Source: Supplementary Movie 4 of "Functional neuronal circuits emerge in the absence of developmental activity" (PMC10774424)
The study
The authors raise zebrafish larvae in darkness, under strobe light, or in tricaine, a reversible sodium-channel blocker used to silence action potentials from 36 h after fertilization. They then test visually guided swimming and image brain activity, asking how much development depends on neuronal activity.

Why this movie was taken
It compares one fish in and out of the drug. A 6-day-old tricaine-reared elavl3:GCaMP6s larva (calcium indicator, brighter when calcium rises, used as a proxy for spikes) is embedded in agarose and imaged by two-photon microscopy in one plane through the brain. Single greyscale panel. Frames 1-303: still in tricaine; frames 304-1201: after washout into fish water. Gratings are projected from below (per 60 s trial: 10 s still, 30 s moving left or right, 20 s still); the stimulus is not marked in the frames. Acquired at 1 frame/s, played at 30 frames/s; many frames are repeats, so elapsed time is unsure. No clock, scale bar or region labels; originals were about 0.7 µm/pixel, but this file may be rescaled.

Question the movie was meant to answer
What does the calcium signal look like, in space and time, under tricaine and after washout, and does it differ between the two?

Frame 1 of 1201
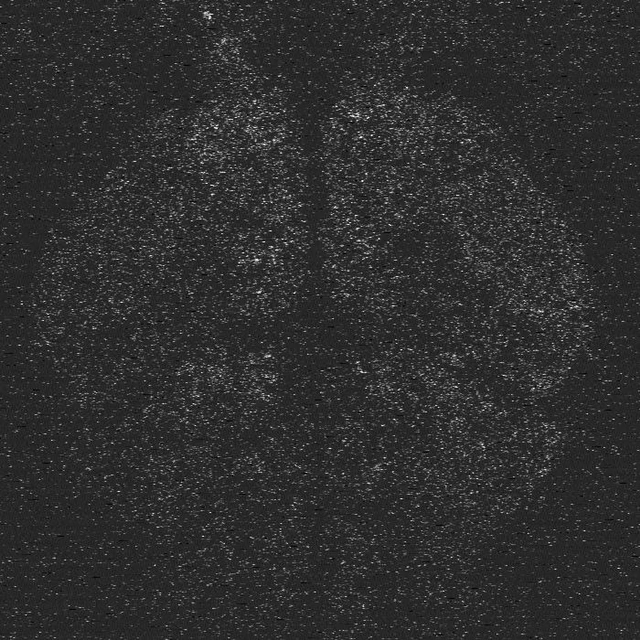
The larva's brain is in tricaine, and its neurons give only a faint, patchy GCaMP6s signal, consistent with the low resting calcium expected when sodium channels are blocked. One frame cannot prove silence, because resting calcium and expression level also set brightness, and photon noise hides most single cells.

The elavl3 promoter drives the indicator in most differentiated neurons, so even this weak baseline outlines the brain. Two broad lobes flank a dark midline, probably a ventricle or cell-poor seam. I read their lateral parts as the optic tecta, the medial tissue as deeper midbrain or pretectum, and the dimmer tissue beyond as cerebellum and hindbrain, though nothing is labelled. The few brighter clusters beside the midline could be strongly expressing cells, residual calcium or noise.

In normal larvae, retinal ganglion cells carry motion signals to the tectum and pretectum, pretectal neurons integrate them across the eyes, and hindbrain circuits turn them into swimming and turning. Spikes open voltage-gated calcium channels, and GCaMP6s reports the calcium influx over a second or more.

This fish was raised under the blocker from 36 h, while much of this wiring formed. The experiment asks whether its neurons stay quiet in the drug, and whether organised activity appears once sodium channels are freed.

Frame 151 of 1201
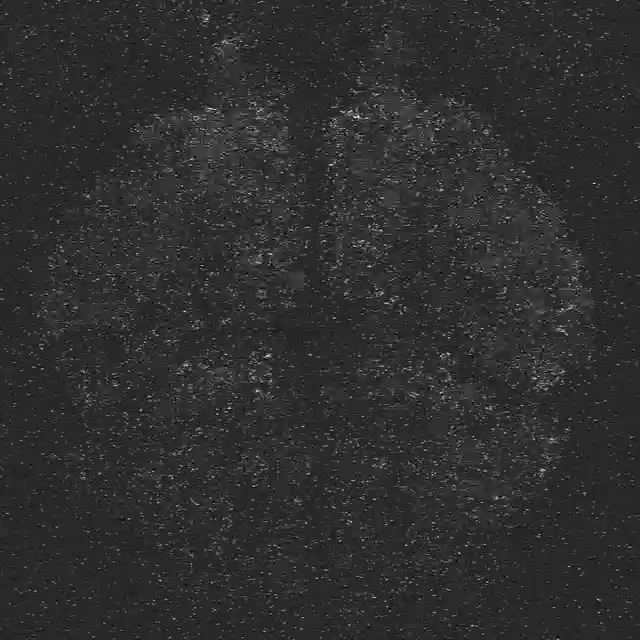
The brain stays quiet as a population under tricaine: the tecta, deeper midbrain and hindbrain keep the same faint pattern, and no region brightens and then decays together. The finer, brighter grain at the start is probably video compression rather than higher calcium.

A few single cells are not silent. One medial hindbrain cell on the right glows for about 50 frames early on; two cells at the right lateral edge of the hindbrain, and one in the small body ahead of the right midbrain lobe (perhaps habenula), brighten later, at different times. Each stays up for tens of frames, slower than a short spike burst would give. Residual firing, sodium-channel-independent calcium entry or release from stores could each do this. The patches beside the midline simply persist, as steady differences in expression, cell density or resting calcium would.

Moving gratings were shown, yet neither the pretectum nor the tectum shows a shared rise. Photoreceptors and most bipolar cells signal with graded voltages, so the outer retina may still respond, but ganglion cells need sodium spikes to send motion information along the optic nerve. In normally raised larvae a brief standard dose leaves some pretectal motion responses (PMC8996001), so silence cannot be assumed from the drug alone.

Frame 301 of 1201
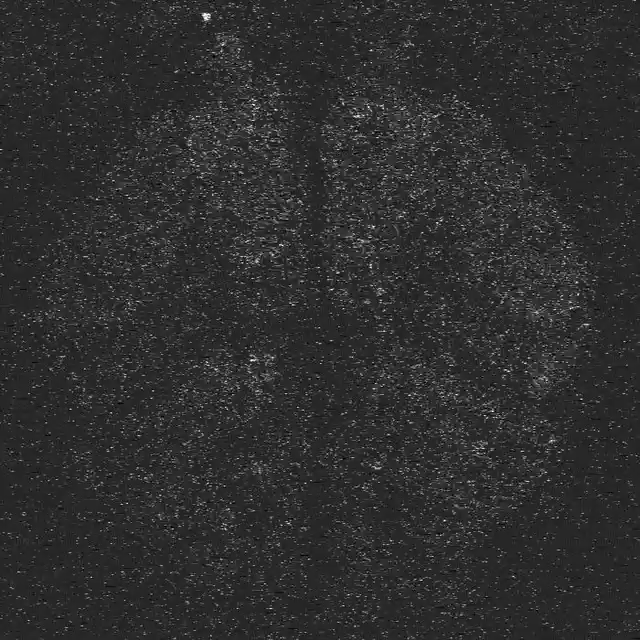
The brain stays quiet as a population to the end of the tricaine period: the tecta, deeper midbrain and hindbrain keep their faint pattern, with no wave, shared flash or decay. The pretectal and tectal neuropils, where visual input would arrive, show no repeated rise larger than about 3% of their signal, although gratings were shown throughout. The sharper grain at the end is probably re-encoding.

Single cells again depart from this. The round, cell-sized spot ahead of the left midbrain lobe, visible all along, roughly doubles its signal within about six frames near frame 244 and then holds a plateau. A burst of spikes should let GCaMP6s decay within seconds, so this fits firing poorly; sustained calcium elevation, perhaps from stress, or a bright object shifting into focus are alternatives. The two cells at the right lateral edge of the hindbrain brighten for a second time from about frame 255, and a medial hindbrain cell and a few near the front of the left midbrain also rise, each on its own schedule.

The block therefore prevents detectable coordinated and visual activity without abolishing slow calcium changes in scattered single cells. This is the baseline for washout, which begins three frames later.

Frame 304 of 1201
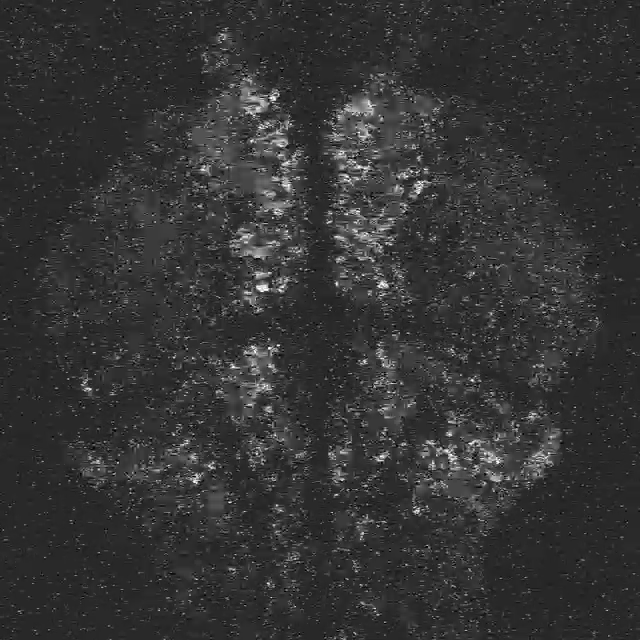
Many of the brain's neurons now give a brighter calcium signal than they did in the drug, as expected if washout has freed their sodium channels and firing has resumed. The jump is a cut between recordings: tricaine leaves the tissue over minutes that were not filmed, so the speed of recovery cannot be read here.

The rise is regional. Cells in two columns flanking the midline, and in paired clusters behind them, rise roughly threefold above background, and lateral bands behind the tecta, perhaps cerebellum or anterior hindbrain, three- to fourfold. The lateral tecta, which in this plane are mostly smooth neuropil, rise much less, by about a third to two thirds, and the surroundings do not change, so higher detector gain alone is a poor explanation.

The focal plane did change somewhat. The brain has moved by about one cell's width across the cut, and the fine pattern of cells matches the earlier one only partly, so some newly bright cells may simply have entered the plane. For the same reason the loss of the lone spot ahead of the left lobe says little about what it was.

One frame cannot separate spontaneous firing, a grating response, or steadily raised calcium; rebound excitability after days of block is possible.

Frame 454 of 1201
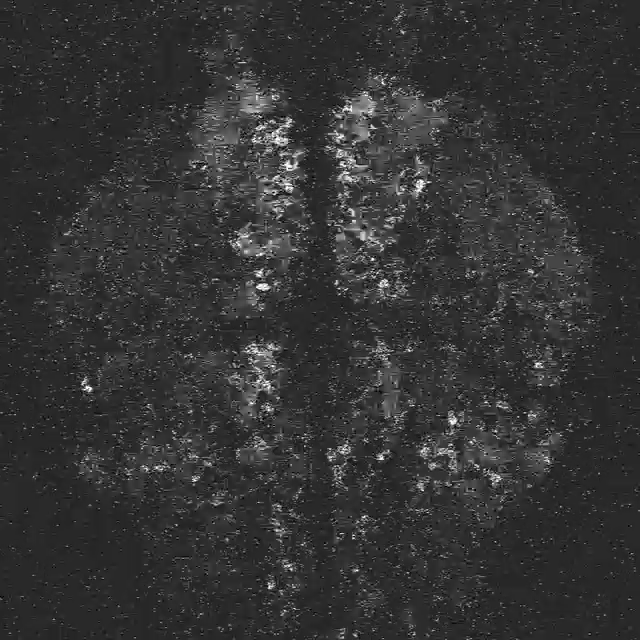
The washed-out brain is responding to visual motion. Just in front of and medial to each tectum lies a smooth, cell-poor patch, probably the pretectal neuropil containing retinal arborization field 9, and it brightens on both sides near frame 314, stays high for about 30 frames and falls, then repeats from about frames 373 and 431. Ten quiet frames, 30 raised and 20 quiet match the trial schedule if each frame is about one second, so gratings almost certainly drive it. The first rise is about 39% on the right and 18% on the left, with onset within a few frames, and the right tectal neuropil rises about 10% in step. Ganglion-cell spikes therefore probably reach the brain in the first filmed trial, although which way the gratings moved is unknown.

The lateral bands follow another rhythm. Both surge together for about 10 frames just after the cut and again near frames 358 and 409, all between grating periods, so these surges are not simple motion responses; attempted swimming or spontaneous drive could recruit them. A cell at the right band's front edge fires separately, bright during the first and third grating periods and dim in the second.

The columns and paired clusters stay bright with little structured change, so raised resting calcium or expression could explain much of their steady signal.

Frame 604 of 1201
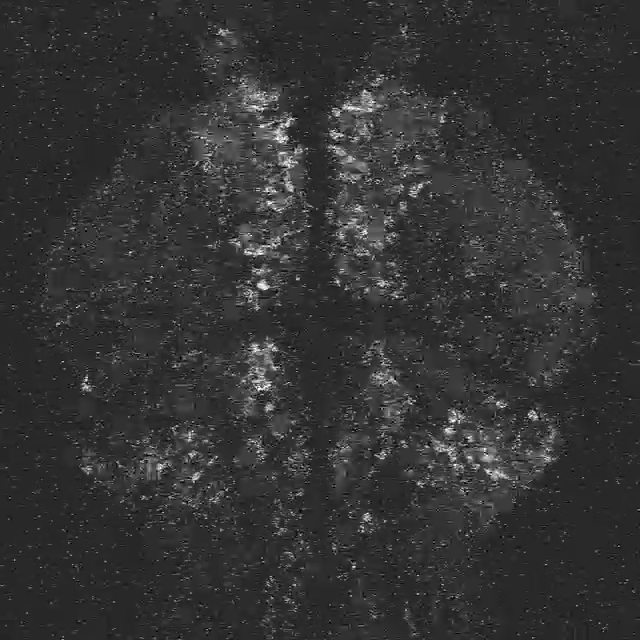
The pretectum keeps following the visual schedule. Its neuropil rises on both sides in two more grating-length periods, from about frames 490 and 549, each time by roughly a quarter or more on the right and less on the left. The right tectal neuropil rises with it, by less than 10%, and the left hardly at all. In other larvae, direction-selective ganglion cells feed both the tectum and the pretectum (PMC8334359), so this pattern is what returning retinal input could produce.

The lateral bands behind the tecta surge as populations near frames 480 and 590, each for about 10 frames. Both sides rise in the same few frames, the left by more relative to its dimmer baseline, and the signal spreads into the lateral hindbrain behind them. Both surges fall while the gratings should be still. Tissue position does not shift with them, and the medial columns change little, so gain or movement explains them poorly; synchronous recruited firing is likely. If the bands are cerebellum, granule cells are good candidates, and attempted swimming or spontaneous network drive could be the trigger.

Single cells add slower signals. The front-edge cell of the right band is bright through the first of these grating periods and dim in the second, and a right medial hindbrain cell climbs and stays high from about frame 550.

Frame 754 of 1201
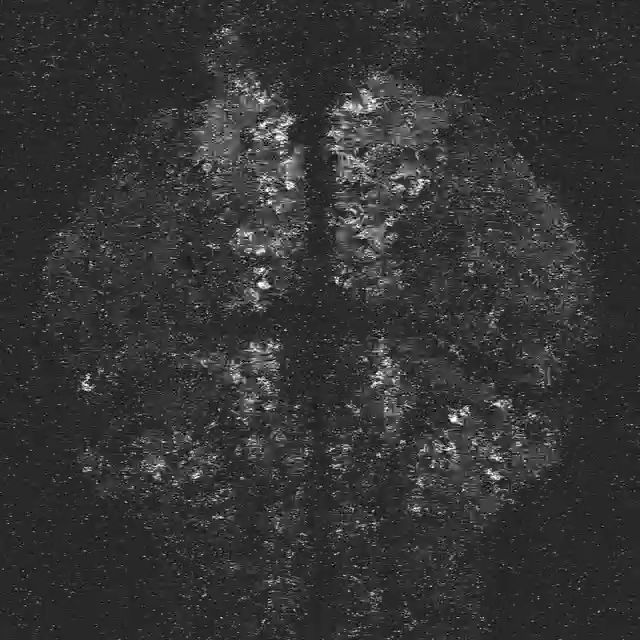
The pretectum responds to each of three further grating periods, from about frames 608, 666 and 725, with its neuropil rising 23-30% on the right and 15-22% on the left. The right tectal neuropil again rises with it, by about a tenth. A response that repeats this reliably means retinal drive is not fading as the recording goes on.

The lateral bands, probably cerebellum, surge together once, near frame 646, just after the gratings should have stopped, and otherwise stay near baseline. An offset response, a swim attempt or spontaneous drive would all fit one such event.

Within the right band, neighbouring cells take different parts. The front-edge cell is bright through the first grating period, dim through the second and bright again in the third, while a cell beside it stays high from about frame 625 to 760. Such local differences argue for separate inputs to single cells rather than one shared signal. A right medial hindbrain cell stays raised until about frame 710 and then drops, a state lasting far longer than one grating, as persistent activity in a hindbrain circuit might.

The medial columns and the paired bright cells at their rear stay near constant.

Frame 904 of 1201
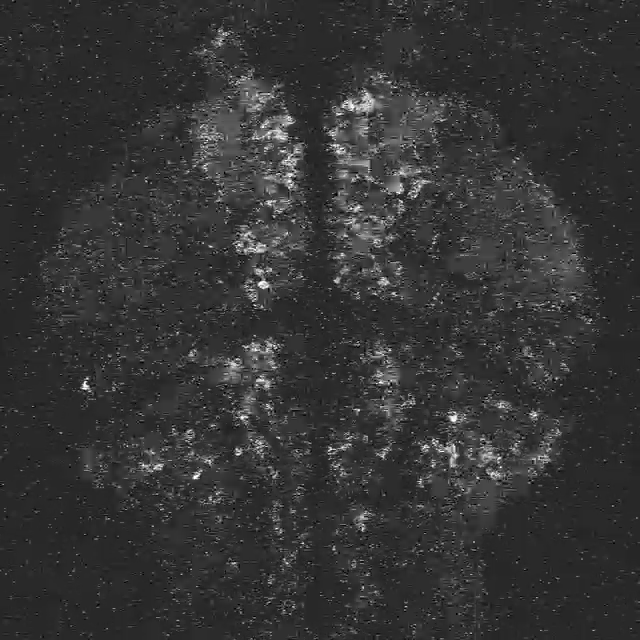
Two joint surges of the lateral bands now fall at or near visual motion. Both bands rise near frame 790, just after the gratings should start, and again, more strongly, near frame 853, about 11 frames into the next grating period. Each lasts about 10 frames, and on both occasions the left rises by a somewhat larger fraction than the right. Because earlier surges came mainly while the gratings were still, motion cannot be their only trigger; attempted swimming, which gratings can evoke but which also occurs spontaneously, is a reasonable guess.

The pretectal neuropil responds in both grating periods, by 25-35% on the right and about 19% on the left, and begins another rise near frame 901. The right tectal neuropil rises 11-14% with it. The visual response and the band surges thus overlap here without sharing a time course.

The cell at the right band's front edge stays bright through the first surge and dims around the second. It is therefore neither a regular participant in the surges nor regularly opposed to them.

The right medial hindbrain cell switches back to its raised state from about frame 825 and holds it. The paired bright cells at the rear of the columns stay near constant.

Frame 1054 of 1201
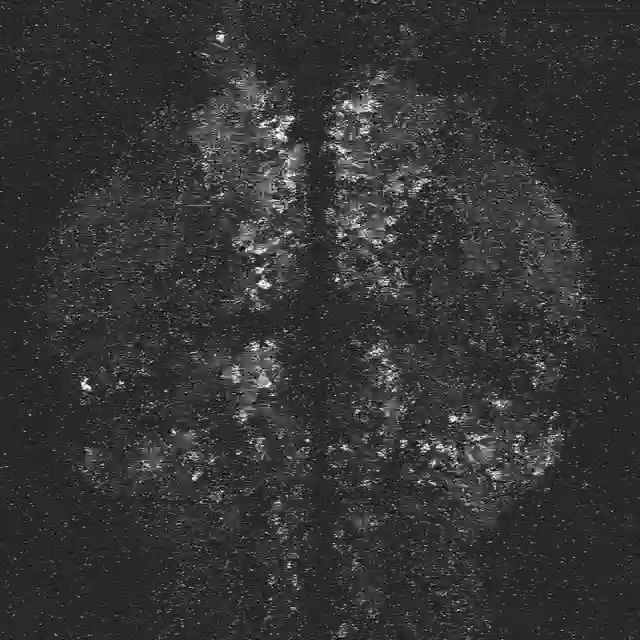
The visual response continues while the lateral bands fall back. The pretectal neuropil rises in three more grating periods, from about frames 901, 960 and 1018, by 25-33% on the right and 15-22% on the left, and the right tectal neuropil follows by 7-10%. Neither lateral band has a strong joint surge in this interval, although the pretectum responds as before, so visual motion alone does not trigger the surges.

Single cells remain active. The cell at the right band's front edge is bright early, dim near frame 980-1000, then bright again from about frame 1005 through the last grating period. The right medial hindbrain cell holds its raised state until about frame 1040 and drops by the end. In the left paired cluster a cell brightens as the last grating period begins, fades and rises again at the end. A cell ahead of the left midbrain lobe, perhaps in the habenula, climbs from frame 1039 to nearly triple its brightness by frame 1054. It lies further back than the spot seen in tricaine, so it need not be the same cell.

These mismatched time courses indicate separately driven cells, not one fluctuation of gain or focus.

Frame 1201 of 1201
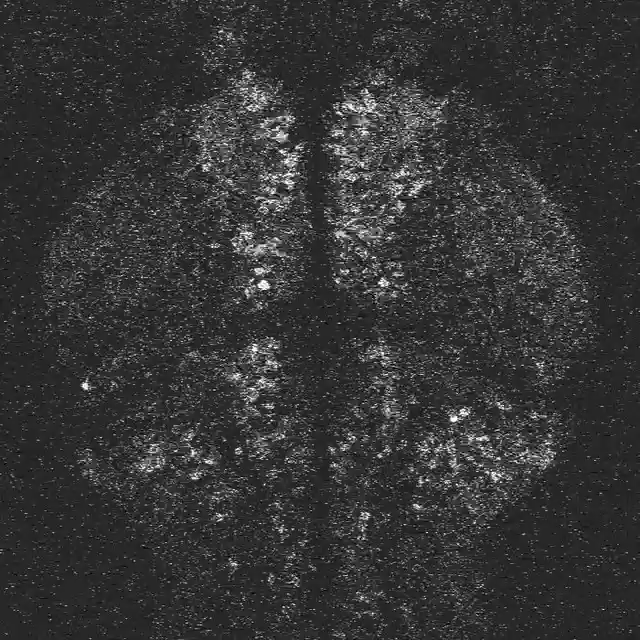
The washed-out brain is still responding to visual motion at the end. The pretectal neuropil rises from about frames 1077 and 1136, by about 30% on the right and 22-24% on the left, and starts a further rise at about frame 1195. The right tectal neuropil rises 12-13% with it and the left less than 6%, so a weak tectal response is present under the grain. Across the washout recording the pretectum has now responded in all 15 complete grating periods.

The lateral bands stay near baseline, with one modest joint rise near frame 1195. The front-edge cell of the right band switches on and off, the right medial hindbrain cell returns to its raised state from about frame 1140, and the rises in the left cluster and ahead of the left lobe decay by about frame 1095. A decay over tens of frames suggests prolonged firing rather than noise.

Overall, this fish shows little coordinated activity and no detectable grating response under tricaine, but reliable pretectal responses, band surges and separately active cells after washout. A visual pathway built under the block can therefore carry motion signals soon after release. Whether it distinguishes left from right, or guides swimming, is not shown, because direction is unmarked and no normally reared fish is compared.

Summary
In larval zebrafish, retinal ganglion cells send motion signals as sodium spikes to the tectum and pretectum, and hindbrain circuits turn them into swimming. Spikes also admit calcium, which GCaMP6s reports slowly. In tricaine (frames 1-303), this drug-reared larva showed no shared event and no rise with the gratings. About 15 scattered cells brightened slowly and independently, including a spot ahead of the left midbrain lobe that stepped up near frame 244.

After the cut at frame 304, columns flanking the midline, paired clusters behind them and lateral bands, probably cerebellum or anterior hindbrain, were three to four times brighter above background, and tectal neuropil less than twofold. Probable pretectal neuropil rose on both sides about every 59 frames, for about 30 frames each time, in 15 of 15 grating-length periods from frame 314 (mean 29% right, 17% left). The right tectal neuropil followed by about 10%. The lateral bands surged together near frames 307, 358, 409, 480, 590, 646, 790 and 853, then only weakly. The rhythm fits the 60 s trials, so one frame is close to one second. Recovery during washout was not filmed.

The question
Yes, calcium differs clearly between conditions. In tricaine it is faint, with no coordinated change and only slow, scattered single-cell changes (frames 1, 151, 301). After washout it is brighter, regionally patterned and organised in time: pretectal and tectal rises on the grating schedule, synchronous band surges between and during gratings, and single cells with their own long episodes (frames 454, 604, 754, 904, 1054, 1201). The timed changes point to resumed firing. The brain moved about a cell's width at the cut, so focus may explain part of the steady brightening, as could raised resting calcium. Sparse spikes in the drug could be missed. With direction unmarked, one fish and no normally reared control, the movie shows visual responsiveness but not direction tuning or normal development.

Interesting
1. The pretectal neuropil responds in the first filmed trial as strongly as later, and far more than the tectum, although the pathway developed under the block (frames 314-344, 1136-1166). Retinal input may be wired without spikes, or matured during unfilmed washout. Confidence is high for the response and moderate for the anatomy; marked stimulus direction, filming through washout and normally reared siblings given the same tricaine would test it.

2. The lateral bands surge together eight times before about frame 860, six of them while the gratings should be still, and then almost stop. Attempted swimming or rebound excitability after release could drive this. Confidence is high for the surges and low for their cause; motor-nerve recording and imaging in darkness would separate the options.

3. Some cells change calcium slowly in the drug, such as two at the right hindbrain edge that brighten twice (frames 110-165, 255-300). They may spike despite the block, or use calcium entry or stores that need no sodium spikes. Confidence is moderate for the changes and low for the mechanism; adding tetrodotoxin or calcium-channel blockers, with voltage imaging, would test this.

